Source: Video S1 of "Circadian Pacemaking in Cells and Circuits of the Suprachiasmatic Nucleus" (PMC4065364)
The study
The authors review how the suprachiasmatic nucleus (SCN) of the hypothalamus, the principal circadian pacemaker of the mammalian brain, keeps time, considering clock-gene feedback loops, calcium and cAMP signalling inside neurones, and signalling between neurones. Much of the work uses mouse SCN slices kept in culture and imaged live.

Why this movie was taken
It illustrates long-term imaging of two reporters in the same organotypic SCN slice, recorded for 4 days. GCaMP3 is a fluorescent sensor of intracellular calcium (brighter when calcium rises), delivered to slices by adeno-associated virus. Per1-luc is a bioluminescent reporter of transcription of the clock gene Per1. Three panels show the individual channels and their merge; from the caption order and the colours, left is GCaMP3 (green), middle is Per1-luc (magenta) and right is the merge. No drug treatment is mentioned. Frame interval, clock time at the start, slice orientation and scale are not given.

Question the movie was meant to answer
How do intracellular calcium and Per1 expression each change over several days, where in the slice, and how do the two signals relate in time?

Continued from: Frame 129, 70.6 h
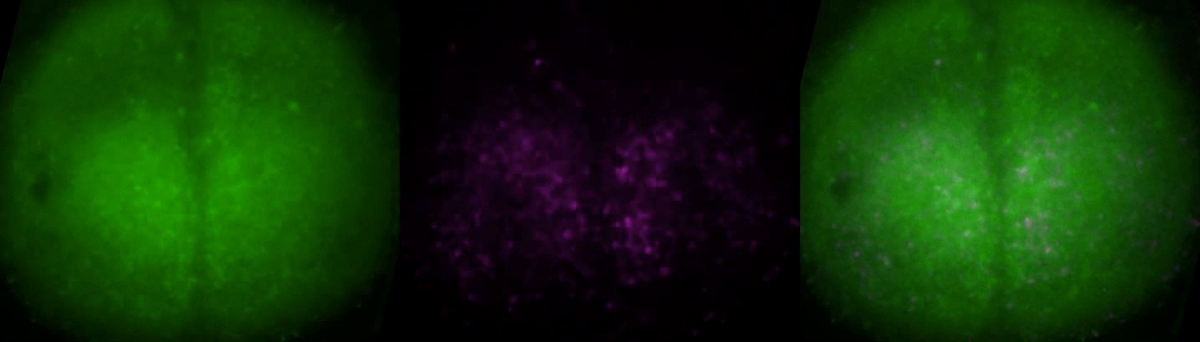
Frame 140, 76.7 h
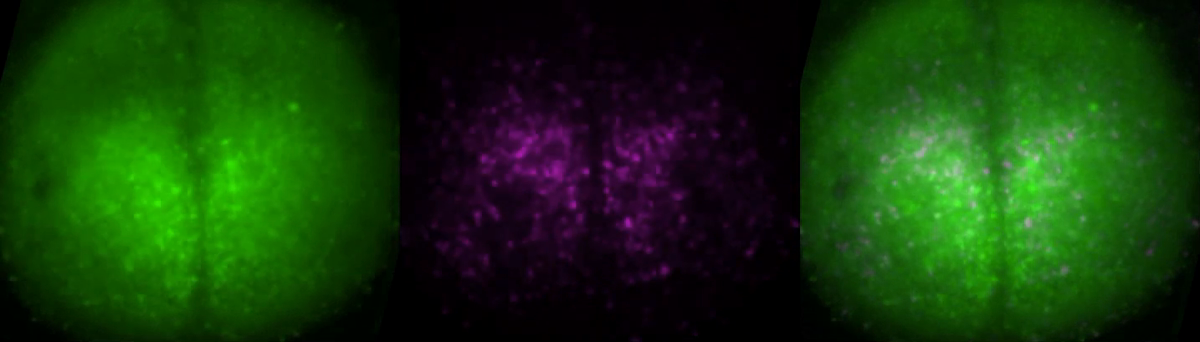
The *Per1* loop passes its third trough and starts a fourth cycle, so the slice's clock is still running, although each Per1-luc crest so far has been lower than the last, the third about a fifth below the first. Per1-luc is lowest at about 72-73 h, some 25-26 h after the previous minimum, then rises slowly and steepens from 74.5 to 76.7 h, probably as PER/CRY repression lifts and CLOCK/BMAL1 regains the promoter.

The early cluster nearly doubles, and the neurones beyond its outer edge and at the same end of the partner nucleus again gain more than twofold. In the partner nucleus, some bright neurones near the midline fade while others, including cells right at its midline edge, switch on, so that edge is a mixture of phases. The isolated cell beyond the cluster's outer edge peaks at about 72 h and fades as the others rise, as expected for a cell running well ahead of the rest.

GCaMP3 cell bodies emerge beside the midline by about 73.9 h and brighten sharply by 76.7 h, extending where Per1-luc is sparse. The steep calcium rise leads *Per1* by an hour at most.

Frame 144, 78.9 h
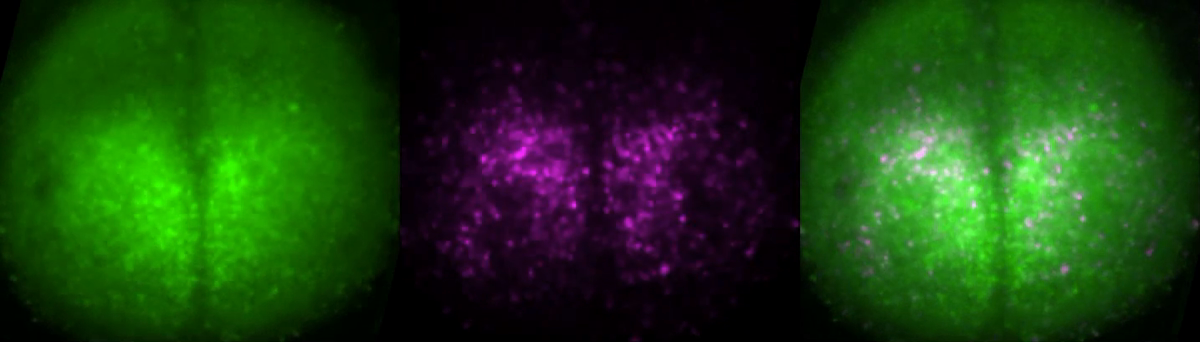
The *Per1* loop is in the upswing of its fourth cycle, with luciferase still accumulating faster than it is lost. Per1-luc climbs at every step to 78.9 h without flattening, so its crest lies ahead. This matches the stage at 53.5 h, about 25 h earlier, at a slightly lower level, and suggests that CLOCK/BMAL1 is again driving a promoter largely free of PER/CRY.

The early cluster gains about half again: its brightest neurones intensify and the haze between them thickens, while a small patch inside it stays relatively dim. Neurones across the body of the partner nucleus match that gain, but the small cells lining its midline edge add only about a quarter. Those cells switched on strongly before 76.7 h and are now slowing, which fits an early crest, with a shallower rhythm as well, better than a late phase.

GCaMP3 brightens by about 13% in both nuclei, and cell bodies become more distinct, so calcium is still climbing along with *Per1*. Its daily swing is smaller than that of Per1-luc, but it covers a similar share of that swing in this interval.

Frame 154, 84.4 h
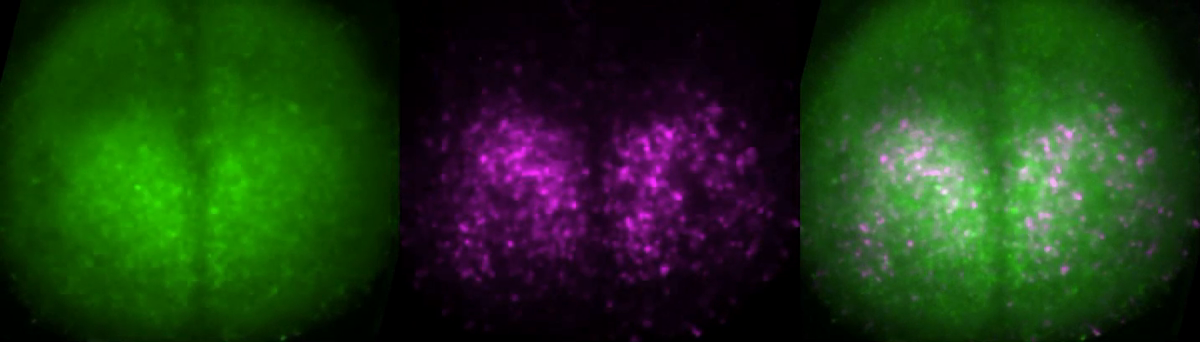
Calcium turns down while *Per1* output crests, the fourth time the slice has run through this order. GCaMP3 holds until about 80-81 h, then fades across both nuclei, and many distinct cell bodies beside the midline sink into the haze. Firing and calcium entry are probably waning. Per1-luc builds to about 82-83 h and dims slightly by 84.4 h, mainly in the early cluster, so luciferase synthesis no longer outpaces loss. Calcium again leads by about 2 h, including reporter delay, and both turns come about 25-26 h after the last.

The crest moves through the tissue. Isolated cells beyond the early cluster's outer edge fade, while neurones farther along that nucleus and toward the partner's lateral edge fill in and hold, as a phase wave predicts. Some small cells lining the partner's midline edge also dim as their neighbours gain, having crested at about 79-80 h. This confirms that part of that edge is early.

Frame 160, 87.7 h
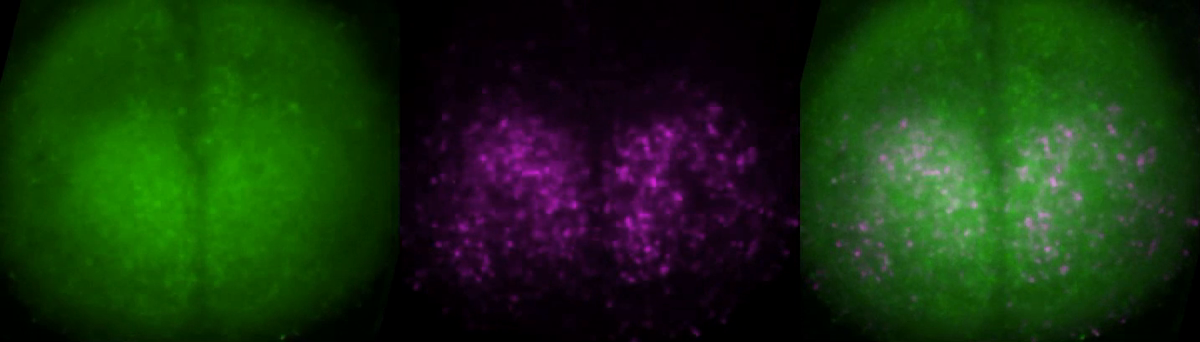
The slice enters the falling phase of its fourth *Per1* cycle, about 25-26 h after the same stage near 61 h. The period holds, but the Per1-luc rhythm is shrinking: its fourth crest reached about three quarters of the first. GCaMP3 peaks have meanwhile grown, so the slice is not simply failing; fewer active reporters, less substrate or a weaker *Per1* rhythm could each contribute. Per1-luc dims steadily in most neurones, as expected when PER/CRY probably repress the promoter and luciferase loss outpaces new synthesis.

The early cluster again falls most, its bright neurones sinking into a common haze. Neurones in the partner nucleus near the midline, and others toward both lateral edges, dim somewhat less and stay distinct, through slower decline, a shallower rhythm or, toward the lateral edges, later phase.

Calcium is further along. GCaMP3 cell bodies beside the midline merge into a smooth haze, so most neurones are probably nearing low calcium. A few isolated cells beyond the nuclei's early end stay sharp or stand out more. Loss of focus or bleaching therefore cannot readily explain the fade, and those cells probably do not share the nuclei's calcium phase.

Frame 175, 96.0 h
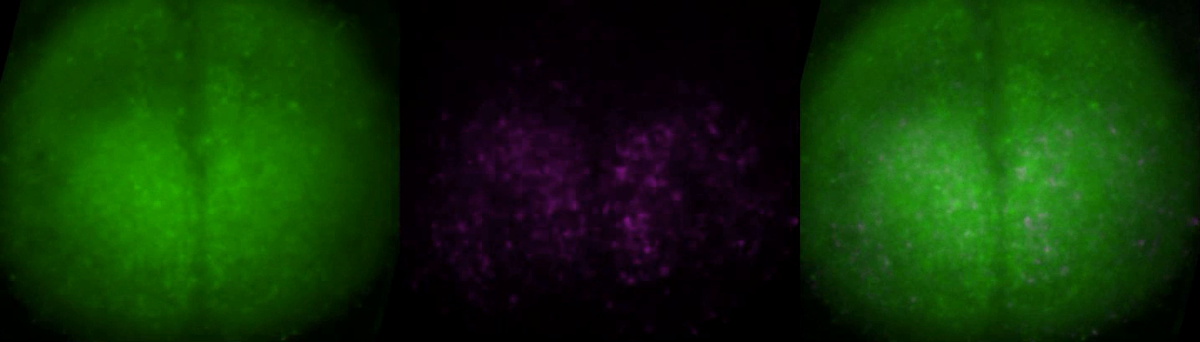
*Per1* output runs down toward its fourth trough while calcium stays on its low floor as recording ends. Per1-luc dims throughout, with the larger losses before about 93 h, as expected if PER/CRY repression persists while existing luciferase is lost. The minimum is not yet evident; earlier troughs would place it near 98 h.

The early cluster sinks to a faint haze, while many neurones near the midline of the partner nucleus fade but stay distinct. A few isolated cells beyond the cluster's outer edge hold their light, and the one that peaked near 72 h is rising again at the very end, one cycle later. It is therefore rhythmic but out of phase.

GCaMP3 is lowest at about 88-91 h and gains less than 1% by the end, the same in the nuclei as outside them, so calcium has not visibly begun its next rise. Over four days calcium falls to a long floor, then rises steeply at about the time *Per1* output turns up, and peaks 2-3 h before Per1-luc. Reporter delay inflates that lead. The repeated order fits coupled clocks, but causation remains untested.

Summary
The SCN neurones keep time through a loop in which CLOCK/BMAL1 drive *Per* and *Cry*, and PER/CRY later repress them. Firing, calcium and cAMP follow this loop and, in other work, feed back on it through CREB, while neuropeptides couple the cells. Here both nuclei run nearly four cycles without a visible external cue, with a period near 25.5 h. Per1-luc crests at about 6, 31-32, 57 and 83 h and reaches minima at about 21-22, 47 and 73 h. The crests shrink steadily, the fourth to about three quarters of the first, while GCaMP3 peaks grow, perhaps with viral expression. GCaMP3 peaks at about 4, 29, 55 and 81 h, falls to a floor that stays almost flat for 10-12 h, then rises steeply as *Per1* output turns up. Single cells dim as well, so loss of synchrony alone does not explain the shrinking Per1-luc signal. In each cycle the *Per1* crest starts at one end of both nuclei beside the midline, probably dorsal, and reaches the lateral edges about 3 h later. This repeating phase wave is probably maintained by coupling, which was not tested.

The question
The movie answers most of it. Both outputs cycle daily in both nuclei, and the two nuclei as wholes crest within about half an hour of each other. Calcium is strongest beside the midline; Per1-luc overlaps it only partly and varies by cell. The waveforms differ: calcium has a brief peak and a long trough, Per1-luc a broader peak and a slow decline (compare 11.0 and 18.2 h). Calcium peaks 2.2-2.8 h before Per1-luc in every cycle, close to the 2.6 h reported elsewhere (PMC3666084). It shows no clear lead at the trough: small rises in GCaMP3 while Per1-luc is still falling are as large outside the nuclei as inside, and the steep rises start within about an hour of the *Per1* minimum. Luciferase persistence could account for most or all of the peak lag. Loss of light during the fall puts its half-life at about 5 h or less, and a range of about 2-5 h would place peak synthesis near or before the calcium peak, if displayed brightness is proportional to light. True transcriptional order and causation remain open.

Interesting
First, calcium runs through the tissue in the same direction as *Per1* but in about 1 h rather than 3 h, so the calcium-to-*Per1* lag grows from about 2 h at the leading end to about 4 h at the lateral edge. Network input may align calcium more tightly than the clock genes, or out-of-focus GCaMP3 light may smooth its wave. The difference is fairly certain, its cause is not. Single-cell confocal calcium imaging with and without tetrodotoxin would test this.

Second, bright neurones near the midline of one nucleus keep Per1-luc while the opposite cluster fades (70.6, 96.0 h). They crest from about 1 h early to 2 h late, but share a shallow rhythm with a high baseline. They may be a cell type with steady *Per1* drive, or carry more stable reporter. The shallow rhythm is fairly certain. Staining for AVP and VIP and measuring *Per1* RNA would help.

Third, one isolated cell beyond the early cluster's outer edge peaks near 21, 50 and 72 h, 7-10 h ahead of the main crest, while a neighbour peaks 2-6 h after it. They may be weakly coupled neurones or another cell type. The timing is fairly certain, the identity is not. Tracking such cells, staining them and blocking VIP signalling would help.

The midline zone where GCaMP3 is bright and Per1-luc sparse is still rhythmic for *Per1*, only dim, so it probably differs in reporter level or cell type rather than lacking a clock.

